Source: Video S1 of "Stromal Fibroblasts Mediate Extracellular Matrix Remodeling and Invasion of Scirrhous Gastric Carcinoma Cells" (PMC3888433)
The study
The authors culture human scirrhous gastric carcinoma cells together with stromal fibroblasts taken from the tumoral gastric wall of patients with this cancer, and ask what the fibroblasts do in the cancer cells' behaviour on, and invasion of, extracellular matrix.

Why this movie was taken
It is the basic time-lapse description of the untreated coculture. 44As3 scirrhous gastric carcinoma cells are labelled with CellTracker Green and CaF37 fibroblasts with CellTracker Red; these dyes only tell the two cell types apart and do not report any activity. Both were plated together on a layer of 3D Matrigel (1×10^4 44As3 and 2.5×10^4 CaF37 cells) in a glass-bottom dish. The matrix itself is not labelled. There is a single panel, with the fluorescence overlaid on what appears to be a grey transmitted-light image. One frame was taken every 5 min for 16 h (193 frames). No clock or scale bar is visible in the frames supplied; the scale is not stated.

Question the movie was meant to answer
How do the two cell types move, change shape and arrange themselves relative to each other over time when cultured together on 3D Matrigel?

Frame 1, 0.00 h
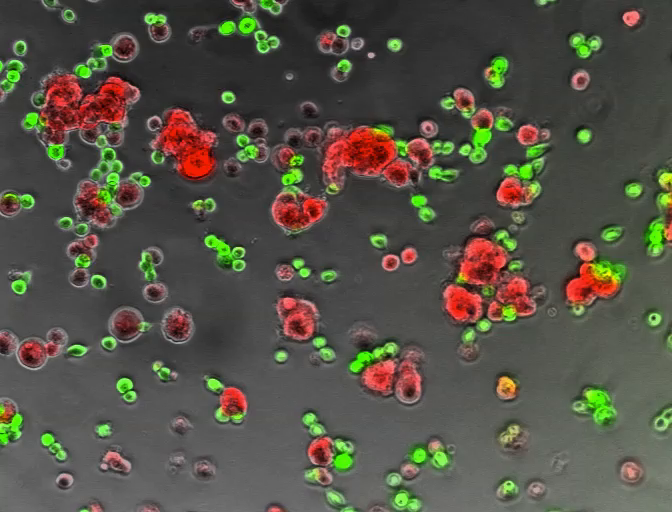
Scirrhous gastric carcinoma spreads through the stomach wall as poorly cohesive cells within abundant fibroblast-rich stroma, and this coculture reduces that partnership to 44As3 carcinoma cells, CaF37 tumour-wall fibroblasts and Matrigel. Matrigel is a soft, laminin- and collagen IV-rich gel resembling basement membrane. Cells normally grip such a matrix through integrins, extend actin-driven protrusions and pull with actomyosin. In other systems, fibroblasts are strong pullers and can deform or degrade matrix, opening routes for carcinoma cells. The experiment asks whether the two populations stay apart, or whether one gathers, carries or leads the other.

At this point both populations look recently settled and have barely engaged the gel. Nearly all the cells are round with smooth outlines, and the fibroblasts lack the long processes they usually make once spread. The CaF37 cells are larger and variably dye-loaded, and many already sit in compact clumps, probably from incomplete dissociation or early cohesion. The smaller 44As3 cells are scattered as singles, pairs and short chains; a few are slightly elongated, perhaps starting to attach. Some already touch fibroblast clumps, but chance settling could explain this. Where the two dyes overlap, cells are probably stacked, so overlap alone does not show fusion or engulfment.

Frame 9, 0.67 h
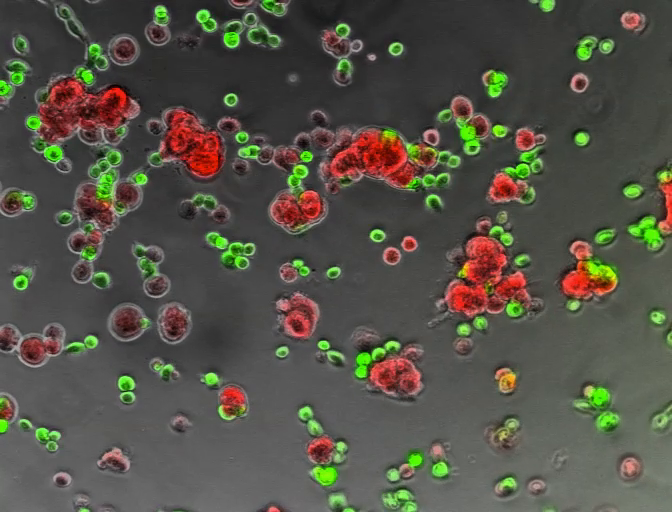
The CaF37 clumps are compacting, with fibroblasts pulling on one another before most have spread on the gel. The trailing arm of the large central aggregate shortens and folds into the main mass, two adjoining fibroblasts lower in the field round up into one body, and the lobes of the cluster to the right close their gaps. Cadherin adhesion plus actomyosin tension probably drives this, although traction through the soft Matrigel could also help. Isolated fibroblasts stay round and nearly in place, so the pull appears local. Fine protrusions fringe some clumps, suggesting that edge cells are starting to probe the matrix.

The 44As3 cells are mostly still round, and some switch between tapered and round shapes, consistent with weak, reversible attachment. One carcinoma cell below the central aggregate closes the gap and flattens against its margin, which could reflect active crawling or being drawn in by the gel. A long, thin, faintly labelled cell extends at the upper left, its type uncertain.

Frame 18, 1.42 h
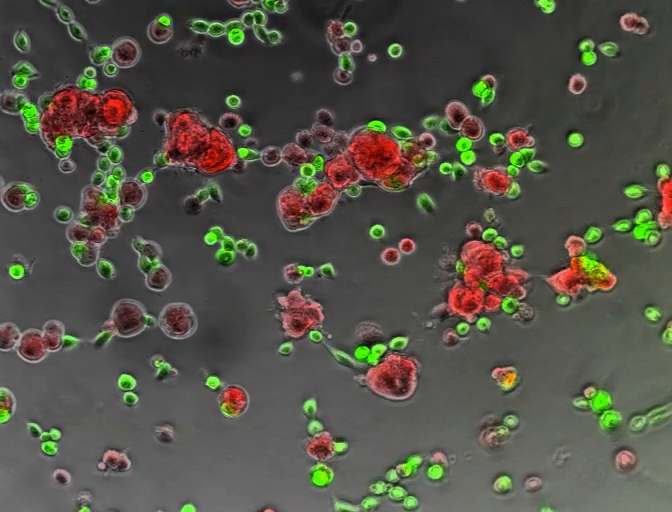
The CaF37 clumps now reach beyond their own borders and begin joining up. On the right, a fibroblast in the mixed cluster draws its rounded side into a cone aimed at the larger neighbouring clump, and from about 1.17 h a thin process spans the gap. Actin-driven extension followed by actomyosin tension would explain this shape. The two clumps have not yet clearly closed in, so the strand shows contact or near-contact rather than proven pulling. The central aggregate does link with the fibroblast pair below it, and the lowest clump smooths into one rounded mass, consistent with continued compaction. Large isolated fibroblasts remain round.

More 44As3 cells are becoming spindle-shaped, including a chain at the top and one cell stretched toward the lowest clump, so they are engaging the gel or neighbouring cells. They move only short distances and several stay at fibroblast margins. Attraction, adhesion and passive matrix drag remain possible, and no invasion route is evident.

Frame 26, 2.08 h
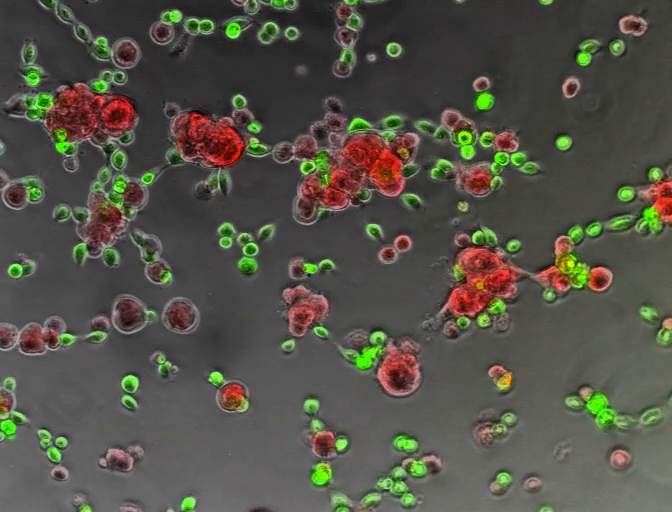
The CaF37 clumps are now pulling on each other as well as on themselves. On the right, the strand between the two clumps has thickened, both ends taper into it, and the smaller mixed cluster has shifted toward its larger neighbour. Its far-side fibroblast loses its tapered shape and rounds up by 2.00 h, probably as its outer grip gives way. This strengthens the earlier suggestion that the strand carries actomyosin tension, although matrix recoil could contribute. The central aggregate also shortens as its lower lobe is drawn in and its fibroblasts rearrange. Large isolated fibroblasts still stay round.

The 44As3 cells are becoming aligned between fibroblast groups. Several form an elongated file linking the mixed cluster to the clump at the right edge, and on the left a spindle-shaped carcinoma cell reaches from one clump toward another. They may be following stretched Matrigel, although cell–cell contact could also align them. The carcinoma cells beside the lowest clump instead bunch together, so their response is not uniform.

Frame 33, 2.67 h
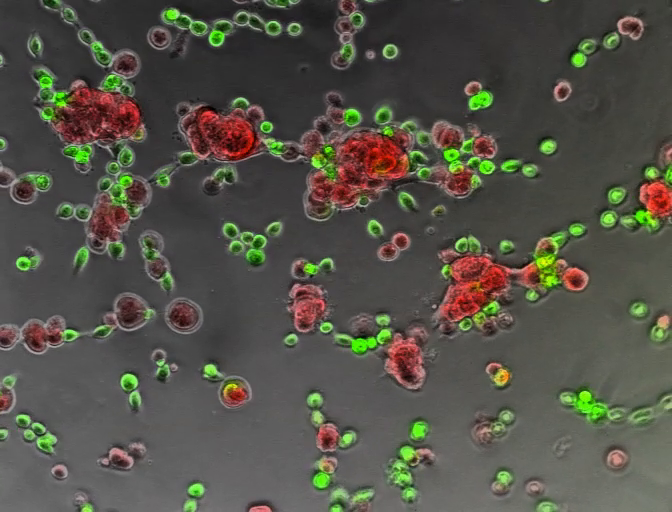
The CaF37 fibroblasts are turning thin links into load-bearing bridges. On the right, the strand thickens steadily into a broad cell bridge, and the mixed cluster moves toward its larger neighbour with its attached 44As3 cells and the still-round far-side fibroblast. Because that fibroblast shows no leading protrusion, it is probably being carried. This favours actomyosin pulling through the bridge, although drag from the unlabelled gel could add to it. A second link forms beside the central aggregate: from about 2.33 h a fine process spans to a neighbouring fibroblast, which moves closer. The aggregate on its other side also tapers and advances toward it.

The lowest CaF37 clump loses its smooth outline and becomes narrow and lobed, so its earlier rounding was not steady compaction. The carcinoma cells beside it, previously bunched, open into a file toward the next clump, probably following contacts or strained matrix. Large isolated fibroblasts stay round, consistent with traction depending on links.

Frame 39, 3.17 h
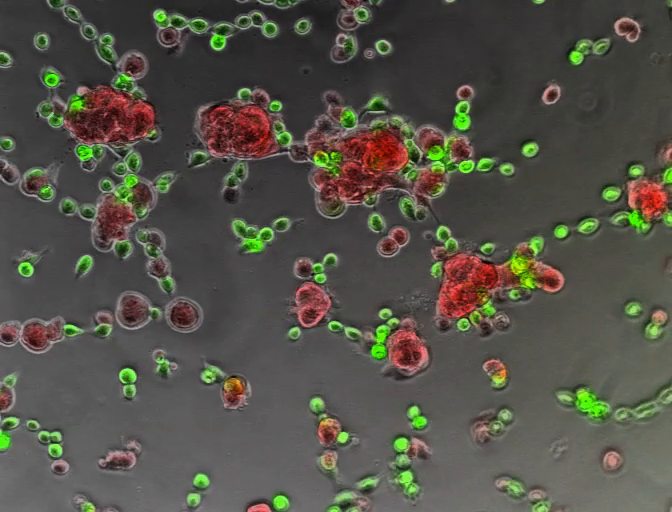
The CaF37 aggregates are extending their traction network, with two of the largest masses now starting to connect. A fibroblast tethered beside the central aggregate sends out a fine process from about 2.92 h, which lengthens toward the right-hand clump. On the facing margin a 44As3 cell becomes pointed and shifts toward it, so carcinoma cells may help complete the link, or may simply be drawn along strained matrix. The tethered fibroblast has itself been pulled in closer to its aggregate.

Older bridges keep shortening. The mixed cluster's far-side fibroblast moves inward and loses its round outline as it merges into the bridge, while its 44As3 file to the right-edge clump stays aligned but more widely spaced. At upper left, the second clump moves toward the central aggregate, and the carcinoma cells trailing behind it separate, probably because their contacts are weaker than the fibroblasts' pull.

The lowest clump and its lobed neighbour round up, so the former's narrowing was transient.

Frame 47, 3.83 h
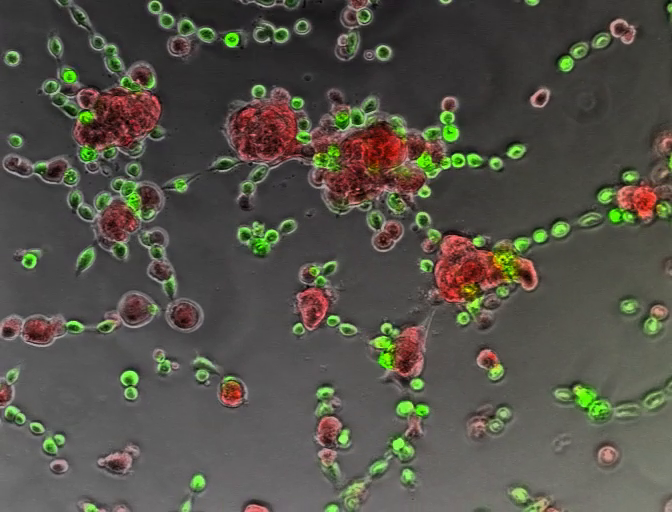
The CaF37 network is shortening its established links and completing a mixed one. The second clump rounds up and closes most of the gap to the central aggregate as their bridge shortens and broadens, while the fibroblasts on the aggregate's far side are drawn in, all consistent with continued actomyosin contraction. The link to the right-hand clump becomes a fibroblast–carcinoma relay: from about 3.25 h the fibroblast's fine process meets a short file of two 44As3 cells reaching that clump, and by about 3.75 h it has shortened to a stub beside the first of them. The two masses keep closing, their gap shrinking by about a tenth, so load probably passes through this relay, the gel beneath it, or both. Meanwhile the lowest clump stretches into a taper toward that same clump, and a fine strand spans the gap by 3.75 h.

The 44As3 cells are falling into line along these axes. Behind the moving second clump, spindle-shaped cells form a drawn-out file toward the left-hand cluster, and the file to the right-edge clump is straighter. A bunched trio at upper right also lines up with a small fibroblast pair, so alignment does not require a large aggregate nearby. Strained Matrigel probably guides them, though direct pulling through contacts remains possible.

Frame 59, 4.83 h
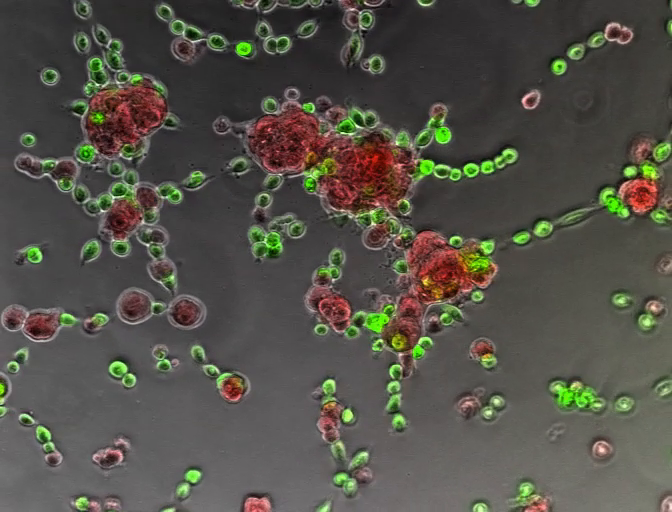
The CaF37 aggregates are merging into one contractile mass, with carcinoma cells caught in and between them. The strand from the lowest clump thickens into a fibroblast-filled arm by 4.33 h and then shortens, bringing this clump against the right-hand one. The mixed link from the central aggregate is reinforced too: the fibroblast's stub broadens into a conical process at the lower margin by about 4.33 h, while the right-hand clump keeps moving and tapers toward it. Cells strengthening a tense bridge and hauling through actomyosin would explain this order, with gel recoil possibly helping. The second clump now abuts the central aggregate.

The 44As3 files bear strain unevenly. The file to the right-edge clump holds as one cell is drawn into a long spindle, whereas the one below the lowest clump splits at about 4.4 h. Its upper part trails after the clump, and a small fibroblast beside that part stretches and is drawn up against the clump's base. At lower right, another file is pulled thin, breaks and its cells round up, showing that alignment is reversible. Increased dye overlap in the merging clumps probably reflects stacking.

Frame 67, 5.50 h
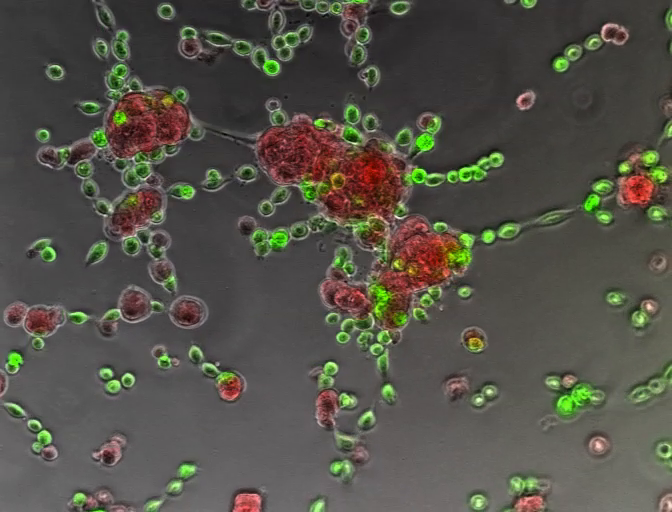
The CaF37 fibroblasts are drawing most of the centre into one mass while extending their traction to the left-hand cluster. The second clump and central aggregate lose the cleft between them, and the right-hand clump presses against their lower margin as the lowest clump's arm shortens. The lobed neighbour also closes in, trapping 44As3 cells at the junction. On the left, the two sides reach for each other: a short cone already projects from the second clump at 5.00 h, a fine thread runs from the facing edge of the left-hand cluster beside a 44As3 cell, and a faint strand spans the gap by about 5.25 h and is distinct by 5.42 h. The left-hand cluster is already shifting inward before this strand is obvious, so earlier pull through matrix or the carcinoma-cell files below may contribute.

The 44As3 cells follow this tension. A bunch below the second clump opens into a file toward the aggregate, and a bright cell is drawn off the right-edge clump into its stretched file. The free-ended file on the central aggregate stays mostly rounded and moves inward with it, probably carried. Nothing yet shows invasion into the gel.

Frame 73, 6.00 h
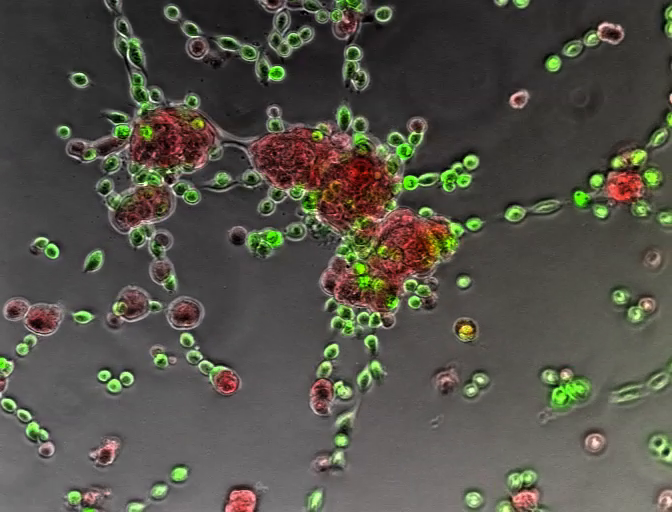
The left-hand CaF37 cluster is now being hauled toward the central aggregate: their strand shortens to about half its length and thickens, most clearly from 5.75 h. Matrix drag is better supported than before, because round 44As3 cells with no visible link to the cluster travel the same way over a similar distance. The fibroblasts are therefore probably reeling in the gel surface through actomyosin traction as well as pulling cell to cell, although active migration of those single cells is not excluded. Below, the lobed neighbour joins the main mass as the lowest clump's arm retracts, enclosing more carcinoma cells at the seam.

The 44As3 files respond according to their anchorage. The file above the moving cluster is drawn into tighter alignment, whereas the free-ended file on the central aggregate buckles into a bunch at its tip. In the right-edge file, a gap opens near the central mass and the cells beyond become shorter and rounder, as if its tension is easing.

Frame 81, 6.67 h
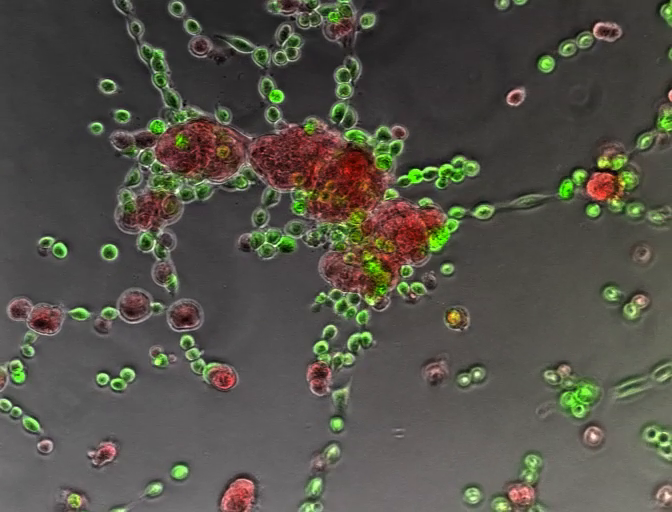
The left-hand CaF37 cluster completes its journey: its bridge shortens and broadens until the two masses abut by about 6.58 h, though a cleft still separates them. The 44As3 file beneath the bridge is squeezed into a bunch under the new seam. The smaller fibroblast clump below barely follows, so pulling is uneven even between neighbours. Unlinked carcinoma cells beyond the cluster shift with it, whereas more distant cells move less. That gradient strengthens the case for actomyosin traction straining and drawing in the gel surface.

Above the aggregate, two separate groups of 44As3 cells close their gaps and become files reaching its margin, through matrix drag, active crawling or both.

The right-edge file did not stay slack as I suggested at 6.00 h: late in the interval one cell draws out into a long, fine-ended spindle and the attached clump moves inward. Carcinoma cells therefore probably help transmit load, alongside the matrix.

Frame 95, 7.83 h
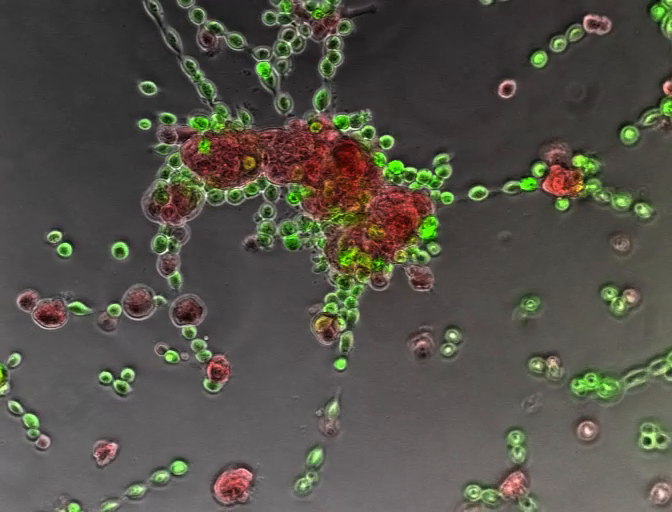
The CaF37 fibroblasts are turning abutting clumps into one continuous contractile mass. The cleft between the left-hand cluster and central aggregate fills from its edges and narrows to a thin seam by 7.83 h, and the smaller clump that lagged at 6.67 h now follows.

On the lower right, a 44As3 cell lying over an isolated fibroblast moves off its aggregate-facing side by 6.83 h, which supports stacking rather than fusion. Carcinoma cells then bridge them to the main mass, and the fibroblast is drawn in until it nearly touches by 7.83 h. Here 44As3 cells probably form a pulling link, though matrix drag or fibroblast crawling could contribute.

The right-edge file shortens as its long spindle rounds up by 6.83 h and the attached clump travels inward. Below the aggregate, carcinoma cells pack into a column while the file beyond it breaks by about 7.25 h. A separate 44As3 bunch, with no large fibroblast mass nearby, opens and joins elongated neighbours, so carcinoma cells may align through their own contacts or locally strained gel.

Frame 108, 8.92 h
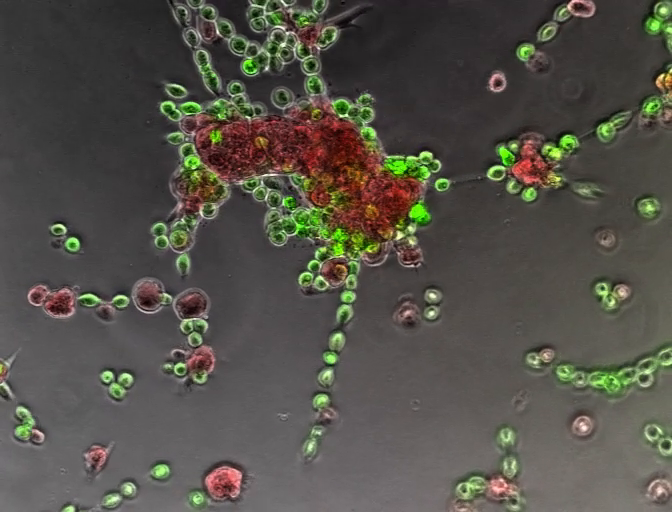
The CaF37 mass keeps contracting while the 44As3 cells redistribute along its lines of tension. Below it, the packed carcinoma column reopens: the fibroblast beside it is drawn up to the mass, and the cells spread outward as the trailing group moves inward. By about 8.75 h they form one long file past a small fibroblast, so the break at 7.25 h was reversible. Traction probably sets this axis, with active crawling filling it.

The right-edge clump is still hauled inward, but its carcinoma bridge empties. One spindle draws toward the clump and rounds up against it by 8.75 h, leaving a fine, straight strand across the gap. This could be a thin process or strained matrix, so the load may not need a continuous cell chain. On the clump's far side, another strand reaches the next carcinoma group from about 8.50 h, while the lower file separates.

An unlinked fibroblast and its neighbouring carcinoma pair also shift toward the mass, again favouring matrix drag. The upper-left file's cells become rounder, suggesting slack.

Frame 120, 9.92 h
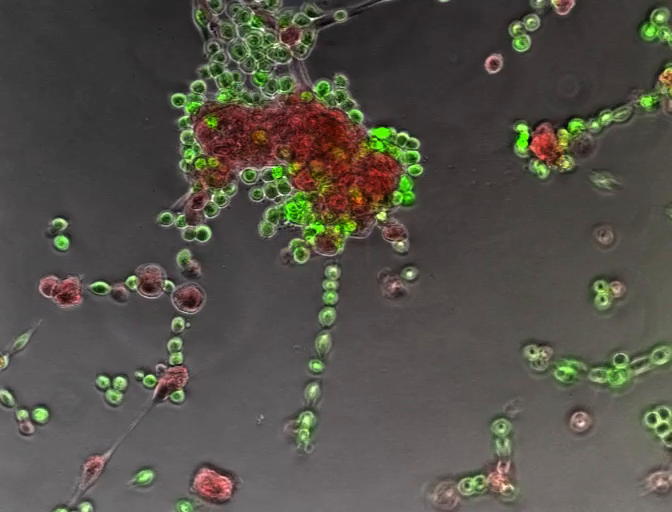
The bridge between the CaF37 mass and the right-edge clump fails, and the recoil shows that both cells and gel were under tension. First, 44As3 cells refill the bridge I described as emptying: one moves out from the clump along the strand and nearly reaches another beside the mass by 9.42 h, while the clump keeps moving inward. Between 9.67 and 9.75 h the link breaks. Within that one 5-min step the clump springs outward by about two carcinoma-cell diameters, the mass recoils the other way, and an unlinked spindle and a round fibroblast beyond the clump also jump outward by smaller amounts, while more distant cells stay put. Relaxing matrix is the simplest explanation for that gradient, with pull from the clump's far-side file probably adding to it. The two travelling cells join the mass, so the strand seems to have served as both cable and track.

Below the mass, one of the unlinked carcinoma pair leaves its partner and reaches a fibroblast at the margin by about 9.4 h. It stays round and its neighbours move far less, so gel drag is unlikely, but crawling and reeling-in by the fibroblast's short spikes both fit. Above, parallel strands tie a fibroblast in the 44As3 field to the mass by about 9.4 h, and the carcinoma files crowd into a dense field.

At lower left, two fibroblasts become spindle-shaped and link by a long process by about 9.83 h, so a competing traction axis is forming. The carcinoma cells above them open into a file.

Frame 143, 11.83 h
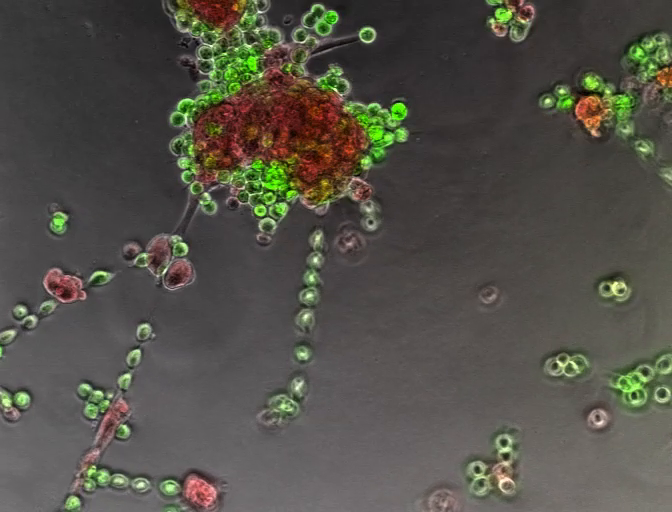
The CaF37 mass is rounding into a thicker spheroid while a further fibroblast aggregate is drawn in from above through the packed 44As3 field. Its lower-left lobe retracts and carcinoma cells fill the hollow, consistent with fibroblast contraction carrying or squeezing them inward; increased dye overlap probably reflects stacking.

Below that lobe, carcinoma cells first string across the gap to a fibroblast pair. A strand becomes distinct by 11.50 h and stouter by 11.83 h as the pair elongates and moves inward, so 44As3 cells may have helped make this connection.

The competing lower-left axis strengthens as its fibroblasts shorten and thicken their link, and carcinoma cells file from it toward another fibroblast clump by 11.17 h. The file joining this axis to the inward-moving pair opens a gap, fitting opposing pulls.

The released right-edge clump keeps moving outward, supporting far-side traction. Well below it, an isolated round fibroblast slides several cell diameters between about 10.6 and 10.9 h while its neighbours stay in place, so it is probably barely attached; not every unlinked cell reports gel movement. Beneath the mass, the long 44As3 file stays aligned after its upper strands disappear, so alignment can outlast visible attachment.

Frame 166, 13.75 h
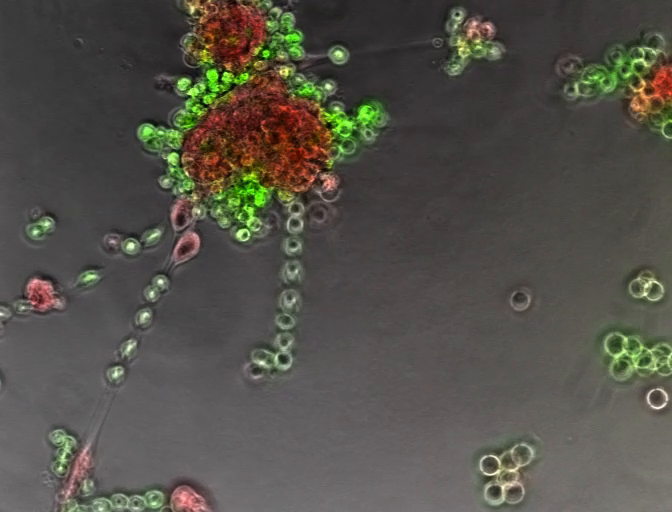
The CaF37 mass is now reeling in the fibroblast pair below it and stretching that pair's link to the competing lower-left axis. Their strand shortens until the leading fibroblast meets the mass around 12.83 h, while its partner becomes a teardrop with a trailing process. The gap I noted at 11.83 h closes by 12.17 h, when the 44As3 file rejoins the pair. Its cells then move massward, leaving bare strands back to the retreating lower-left fibroblasts, so opposing tension persists through the mended link. The carcinoma cells may be crawling along this track or carried by it.

The long 44As3 file below the mass shifts inward and rejoins its margin by about 12.83 h. From above, the second fibroblast spheroid presses 44As3 cells into a narrow seam, and a distant mixed cluster moves inward as a fine strand appears.

The main mass narrows into a fibroblast-rich core with carcinoma cells mostly around it, consistent with stronger fibroblast cohesion or tension. Focus shifts leave deeper mixing unresolved.

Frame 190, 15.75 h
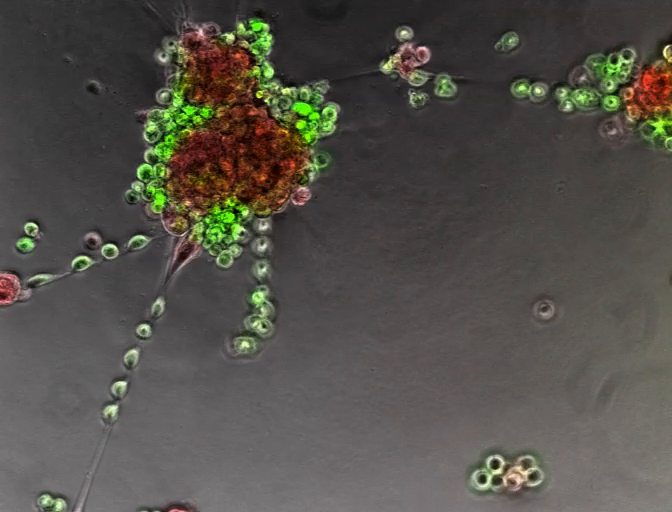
The CaF37 spheroids are joining into one core, with 44As3 cells squeezed to its flanks. The upper spheroid closes on the main mass, a fibroblast cone grows toward it around 14.75 h, and by 15.42–15.75 h it has replaced part of the carcinoma-filled seam. This strengthens the case for preferential fibroblast cohesion, though depth remains unresolved.

The mass is probably also pulled, not only pulling: the joined core shifts toward the lower left by about two carcinoma-cell diameters as fibroblasts there retreat, while the distant lower-right cluster hardly moves. The leading paired fibroblast rounds into the mass by about 15.08 h; its partner stays tapered along the taut 44As3 track. Toward the retreating left-hand fibroblast clump, carcinoma cells form a straight file by 15.08 h, probably guided by tension.

The mixed cluster at upper right travels inward along its strand, while carcinoma cells string out between it and the right-edge clump, partly restoring the axis lost at 9.75 h. The long file below shortens and bunches at its free end. The frames show gathering and transport along the gel, but no clear invasion into it.

